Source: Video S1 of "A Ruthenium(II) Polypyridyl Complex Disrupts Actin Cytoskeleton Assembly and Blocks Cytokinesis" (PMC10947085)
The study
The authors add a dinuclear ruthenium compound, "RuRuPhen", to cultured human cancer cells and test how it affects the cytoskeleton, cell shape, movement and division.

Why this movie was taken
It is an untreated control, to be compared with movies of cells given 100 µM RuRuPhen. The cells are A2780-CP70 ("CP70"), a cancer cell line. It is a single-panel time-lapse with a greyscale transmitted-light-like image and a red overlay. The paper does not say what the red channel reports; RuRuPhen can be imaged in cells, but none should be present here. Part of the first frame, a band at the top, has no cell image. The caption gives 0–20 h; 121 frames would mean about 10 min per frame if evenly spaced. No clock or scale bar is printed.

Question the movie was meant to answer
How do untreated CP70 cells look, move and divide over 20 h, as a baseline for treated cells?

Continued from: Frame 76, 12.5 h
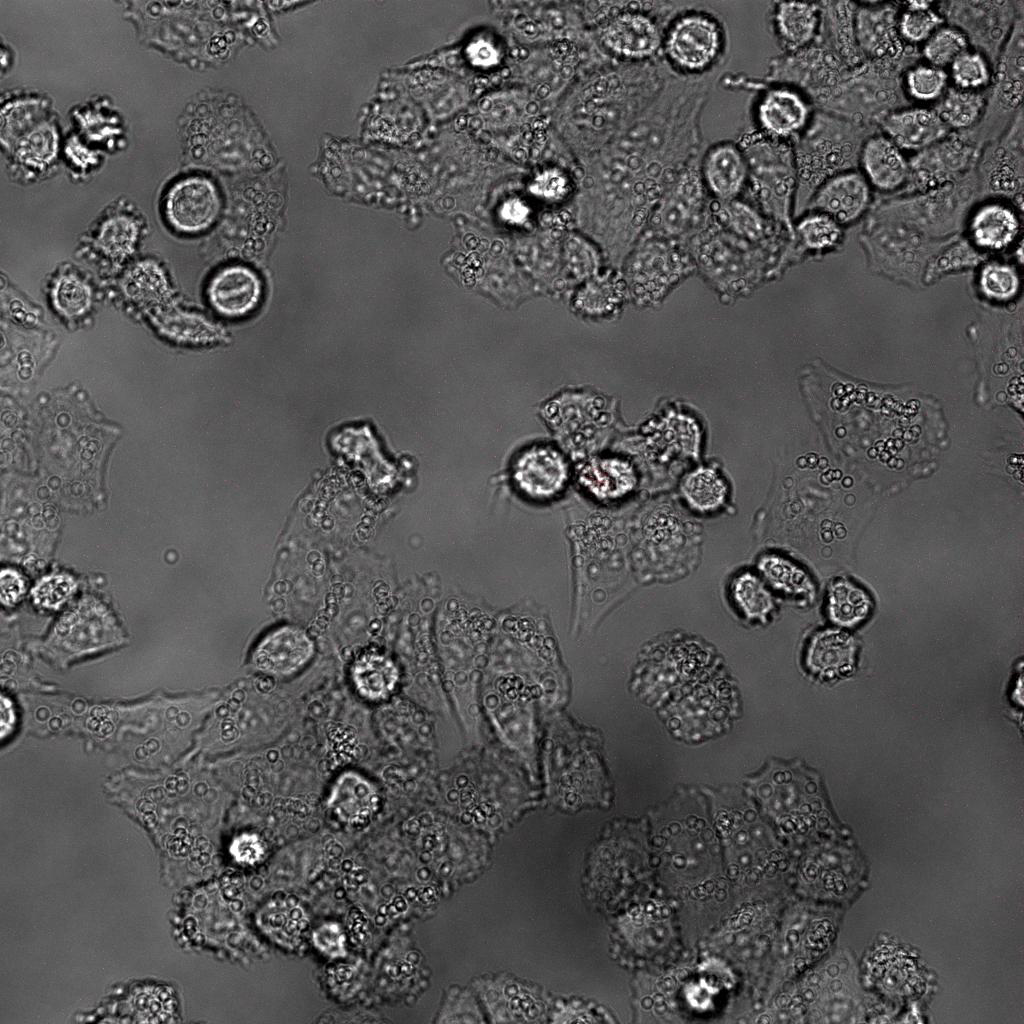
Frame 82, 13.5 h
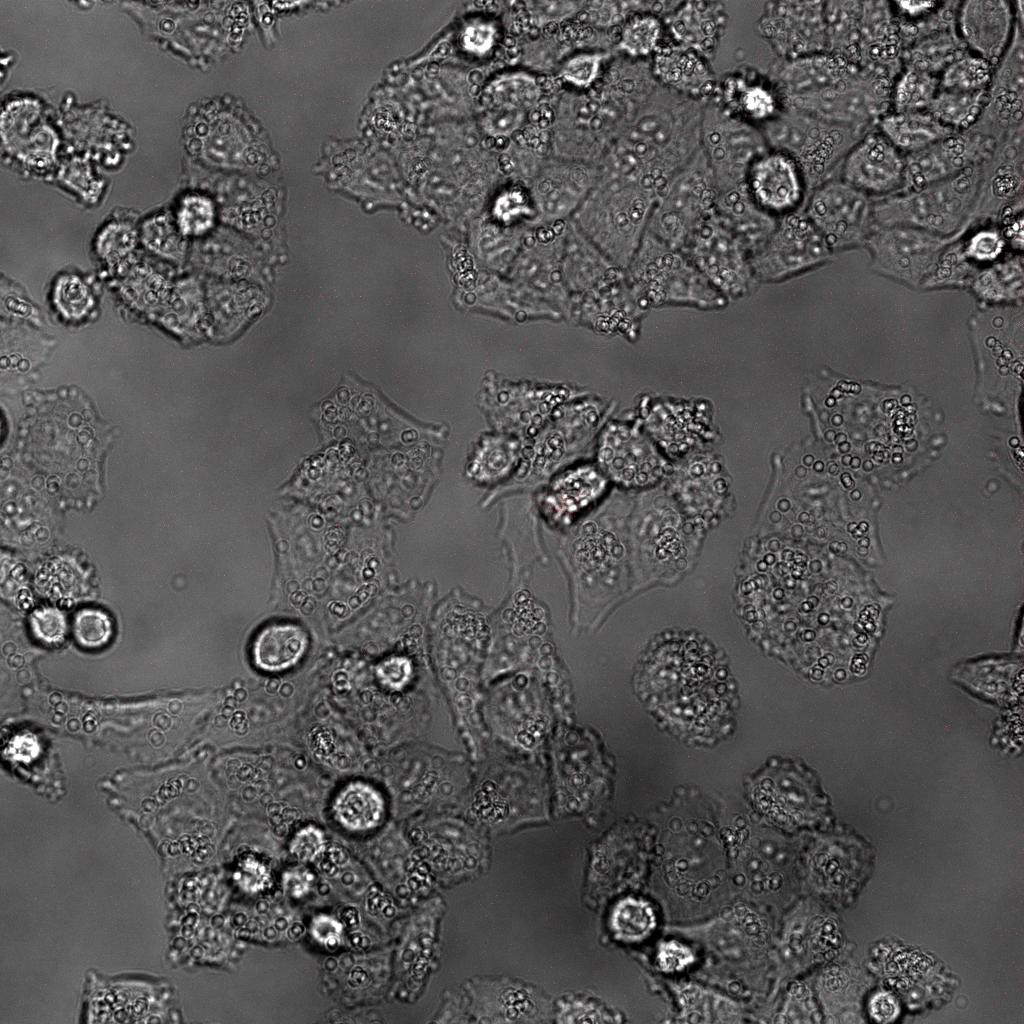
Cells are completing mitosis and re-spreading almost as one process. At the left edge, a polygonal cell starts retracting by 12.8 h, is round at 13.2 h, shows a metaphase plate at 13.3 h and is two daughters at 13.5 h, so chromosome alignment and cleavage follow rounding within minutes. Entry is more variable: the lens-shaped cell on the central island's upper margin takes about an hour to round, perhaps because adhesions release slowly.

Right of centre, four daughters flatten into one patch by 13.2 h, fitting rapid rebuilding of adhesions and protrusive actin. The left-hand fluorescent-group cell divides by 12.8 h and its daughters also flatten, while the label stays with the persistently compact body.

The upper-left blebbing mass is flattening too, favouring blebby cytokinesis over my earlier suggestion of death. In the lower central island, a dividing cell beside an already bright body yields three compact bodies, showing how a neighbour can mimic multipolar division.

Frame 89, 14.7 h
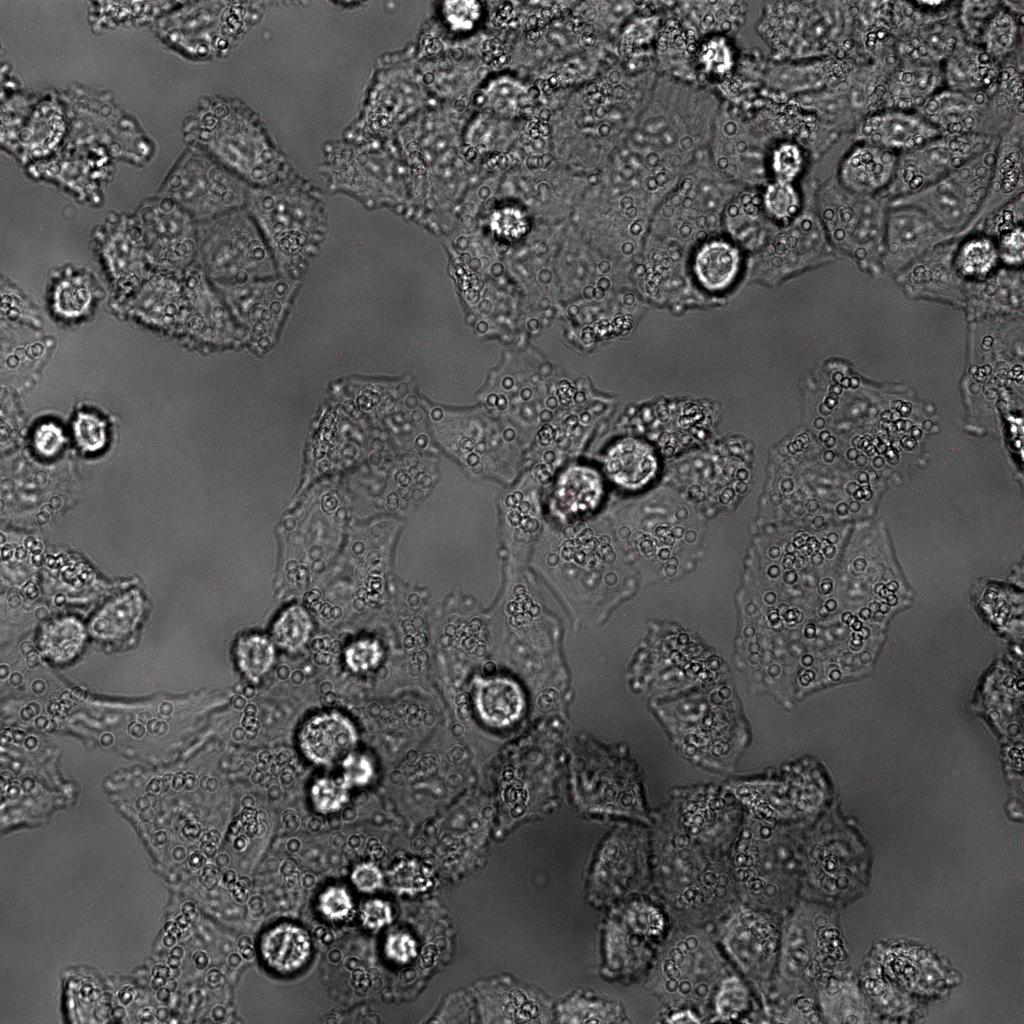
The cells are dividing on a steady schedule, but daughters now differ widely in how soon they re-spread. In the lower-right group, a cell spread at 13.5 h is round at 13.8 h, two daughters by 14.3 h and largely flat again by 14.7 h. At the left edge, another cell is round at 14.3 h and has split by 14.7 h. By contrast, a pair born in the top sheet by 13.7 h is still compact an hour later. Crowding may leave less substrate for new adhesions, though slower recovery or damage is possible.

Earlier daughters left of the fluorescent cell flatten and join the left-hand group. Borders sharpen within the right-hand patch and the isolated granular body without renewed rounding, so maturing contacts between existing daughters fit better than new divisions.

The labelled cell is angular at 13.5 h but round by 14.7 h, beside a newly rounded neighbour. This weakens my reading of it as a persistently round, arrested or dead body; it may be entering mitosis.

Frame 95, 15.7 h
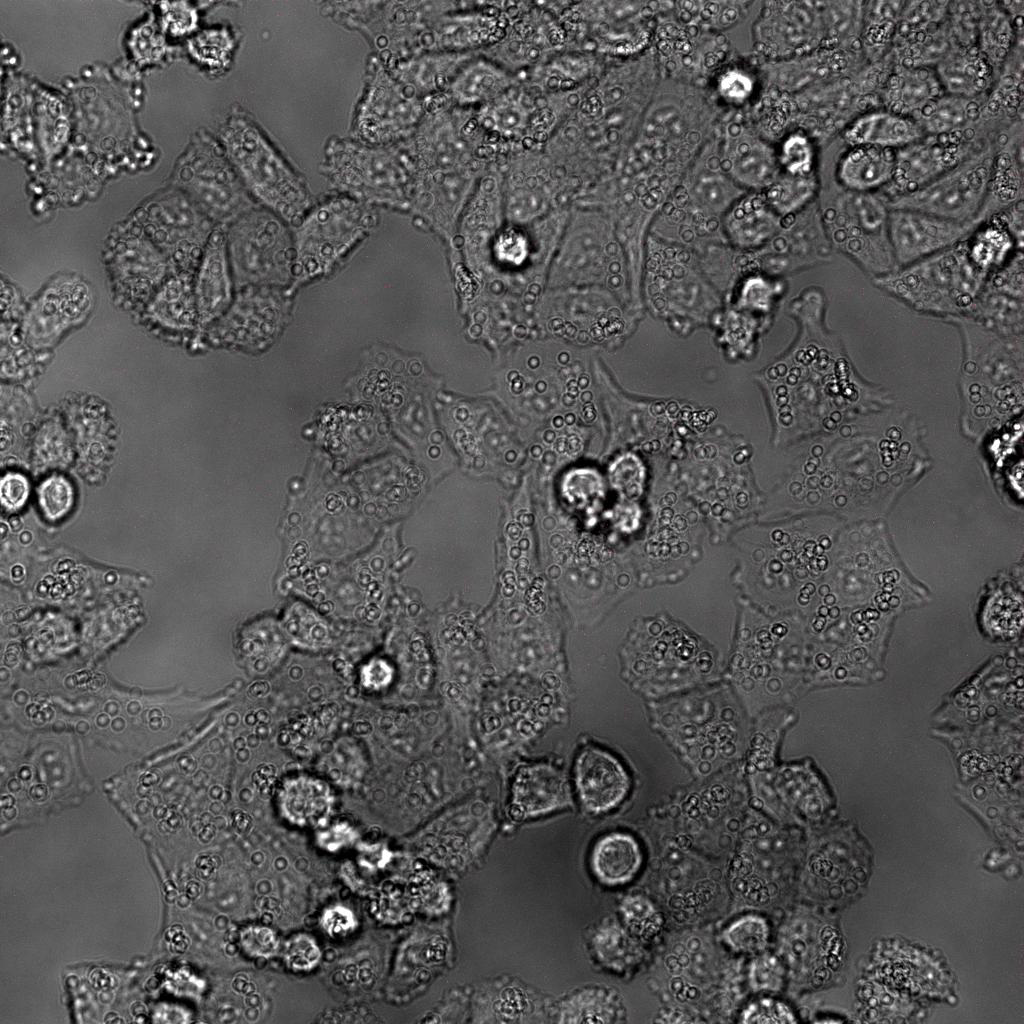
Mitosis keeps its pace, but recovery from it still depends on the cell. At the central island's right margin, a sphere at 14.7 h is two daughters by 14.8 h, and these bleb, then flatten into the sheet by about 15.5 h, probably as cortical tension drops and adhesions re-form. The cell with a metaphase plate at the island's lower edge also splits by 14.8 h, yet its daughters are still compact at 15.7 h. At the left edge, a cell round by 15.2 h is two by 15.7 h. Beside the gap below the island, one flat cell rounds within about ten minutes and its neighbour is retracting, implying rapid adhesion release.

The labelled cell's round neighbour divides by 15.0 h, while the labelled cell stays undivided and gathers blebs at its base. That weakens my suggestion of normal mitotic entry; delay or stress is now likelier. At the upper left, a division's two daughters become a group of three, perhaps by a neighbour joining.

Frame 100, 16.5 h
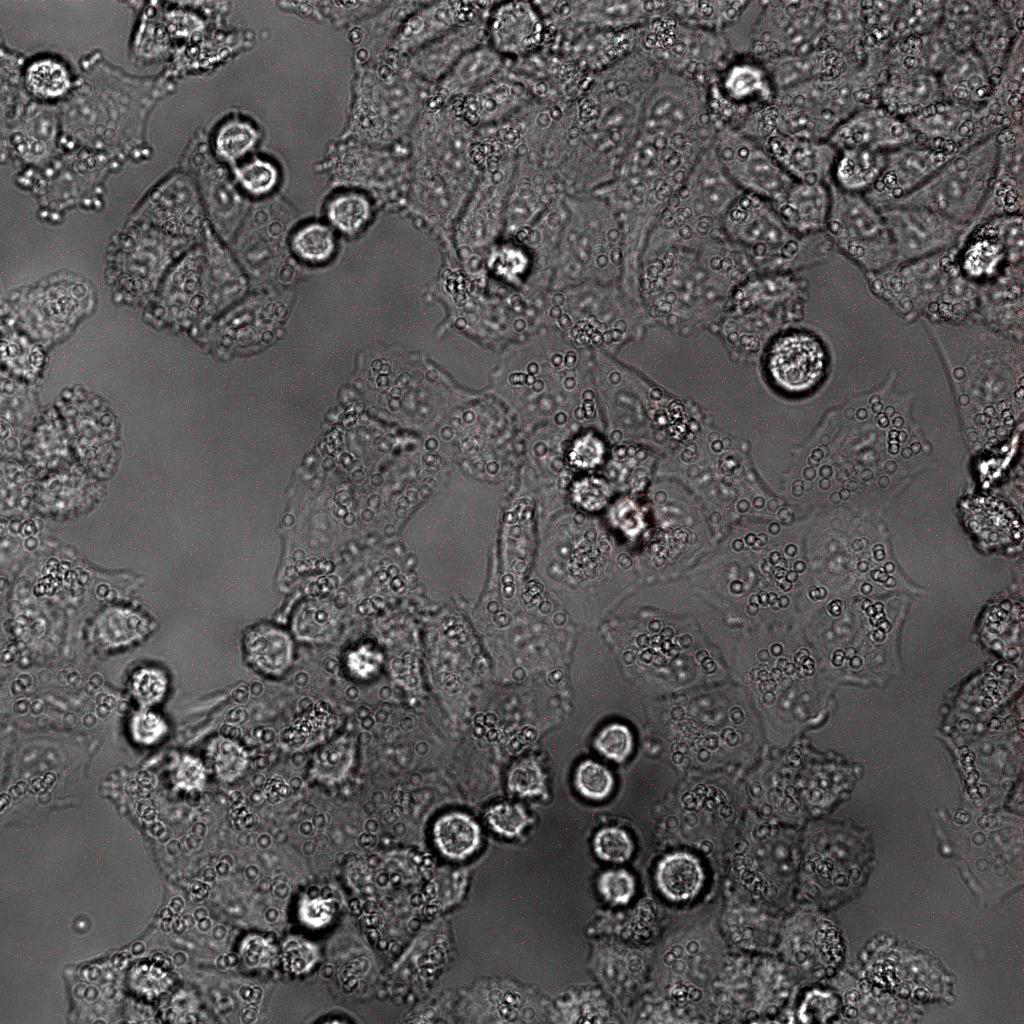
Mitotic entry is now clustered among neighbouring cells, especially around the gap below the central island. The sphere there splits by 16.0 h; its angular neighbour is round at 16.0 h, shows a metaphase plate at 16.2 h and is two by 16.3 h, when the adjoining blebby cell also divides. The next cell along that margin then rounds. Shared ancestry is a likelier reason than a signal passing between cells. In the upper-left island, two edge cells round and divide by 16.3 and 16.5 h while their neighbours stay flat, so these islands tolerate local loss of adhesion.

The granular, star-shaped cell near the fluorescent group becomes a sphere within about 20 minutes, carrying its vesicles inward, while the left-edge daughters flatten.

The undivided round cell in the fluorescent group becomes two by 16.2 h, after about 1.5 h as a sphere, so its mitosis was slow rather than blocked. It is apparently the compact daughter born at 4.8 h, alive after all. By 16.0 h the label has left it for an irregular body that was one of its neighbour's new daughters; passing from cell to cell favours sticky or engulfed debris.

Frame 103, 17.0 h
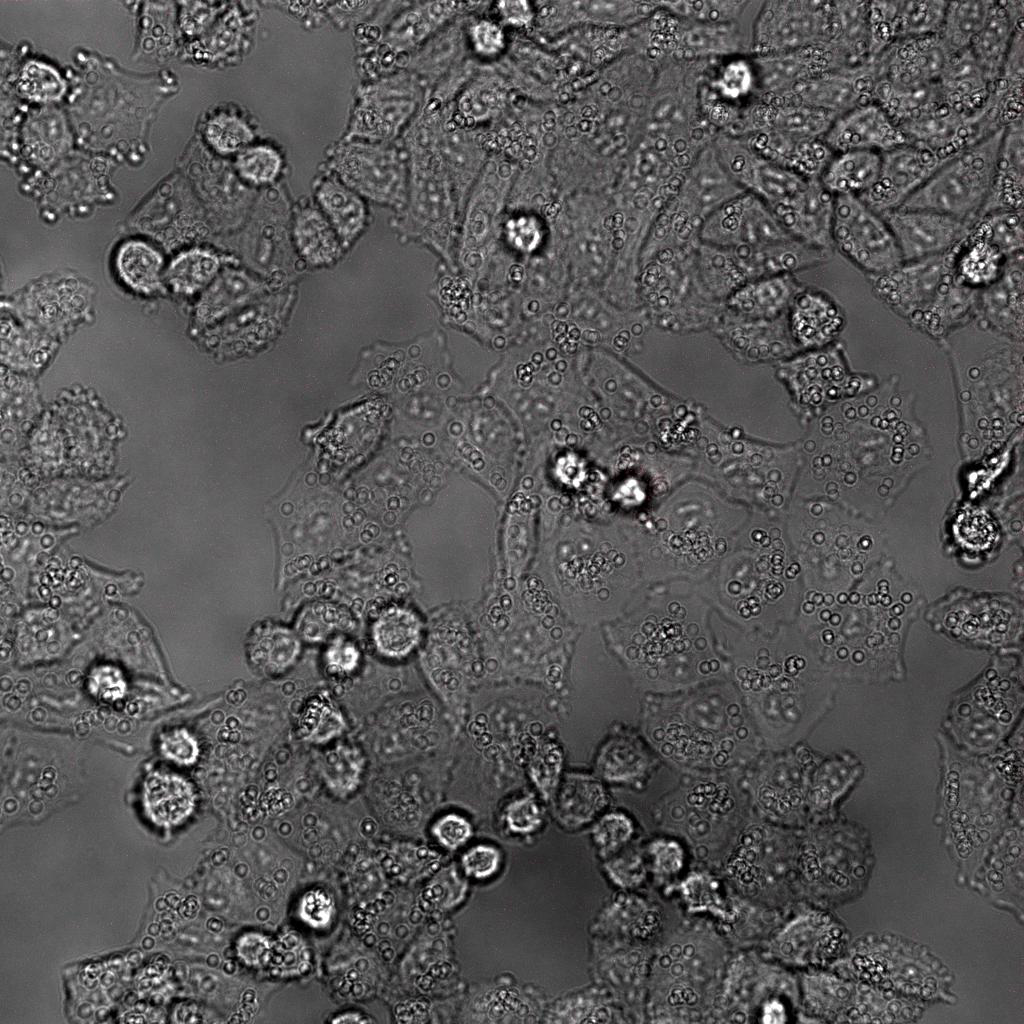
The daughters are now rebuilding contact across open space, so division is helping to close the gap below the central island. A compact pair there starts flattening by 16.8 h, and by 17.0 h forms a chain linking the island to the lower-right group, probably through renewed actin protrusion and cell-cell adhesion. Divisions continue on both margins: the left-hand sphere elongates at 16.7 h, fitting anaphase, and is two cells by 16.8 h. The right-hand one goes from metaphase plate to daughters in about ten minutes.

The granular cell near the fluorescent group splits by 16.7 h, passing vesicles to both daughters. By 17.0 h one abuts the top sheet and the other is extending angular protrusions.

New spheres in the central island and to its lower left, and rounding cells in the upper-left island, keep mitotic entry going. In the fluorescent group, only one of the two unlabelled round bodies stays distinct; the other may have flattened, though its fate is unclear.

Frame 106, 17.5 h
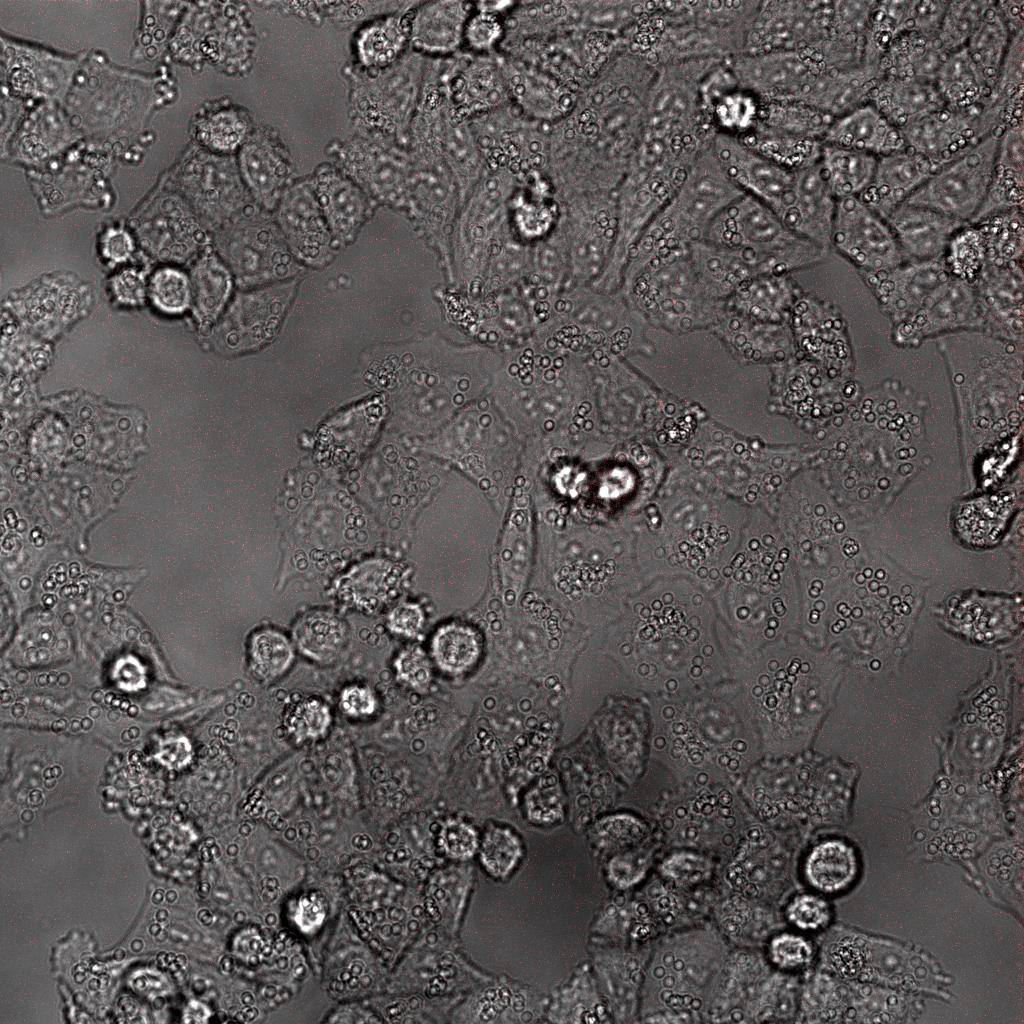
Neighbouring cells are passing mitosis along in sequence, so the same patch holds cells entering, dividing and recovering. On the lower-right group's edge, a lens-shaped cell is a sphere by 17.2 h and two daughters by 17.5 h. The cell above it rounds in about ten minutes and now shows a metaphase plate, fitting prompt spindle assembly. At the central island's left end, a sphere splits by 17.2 h; the flat cell beside it is round by 17.3 h, and a third then retracts. The upper-left island repeats this pattern.

Recovery still varies. The daughters at the central island's lower left, born by 17.2 h, are already flattening, whereas a pair beside the gap stays compact, perhaps slower to rebuild adhesions.

In the top sheet, a bright compact body becomes lobed, possibly late division or death. The fluorescent group's two bright bodies now touch, probably carried together by underlying cells.

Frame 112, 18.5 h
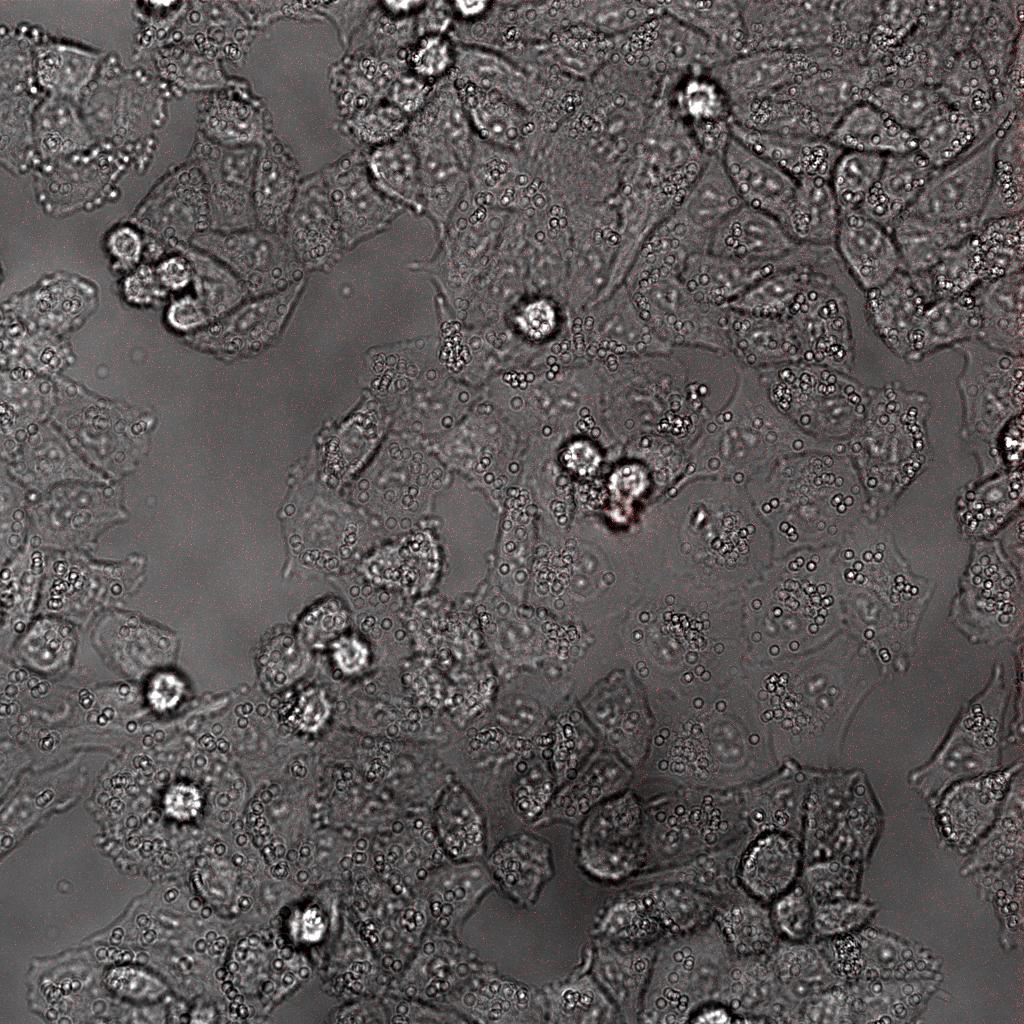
Most cells now finish division and rejoin the sheet within an hour, while a persistent minority does not. At the central island's left end, the right-hand sphere elongates at 17.7 h, fitting anaphase, and is two cells by 17.8 h; with the neighbouring pair, these daughters flatten into one patch by 18.5 h. The retracting cell above them is a sphere by 17.7 h and two cells by 18.0 h, and its daughters are already re-spreading. The lower-right cell with the metaphase plate splits by 17.8 h, and its daughters join a polygonal cluster, probably as cortical tension falls and adhesions re-form.

The compact pair beside the gap becomes angular by 18.2 h, so its recovery was delayed, not blocked. At the central island's lower left, one granular cell flattens, then rounds again, suggesting unstable attachment.

The lobed body in the top sheet becomes one compact body without producing daughters, making late division unlikely. Several other bright bodies also stay round; arrest or death is possible, but two such bodies earlier spread after hours, so duration alone cannot decide. The label is concentrated on an irregular mass beneath one fluorescent-group body, again fitting debris or a dying cell.

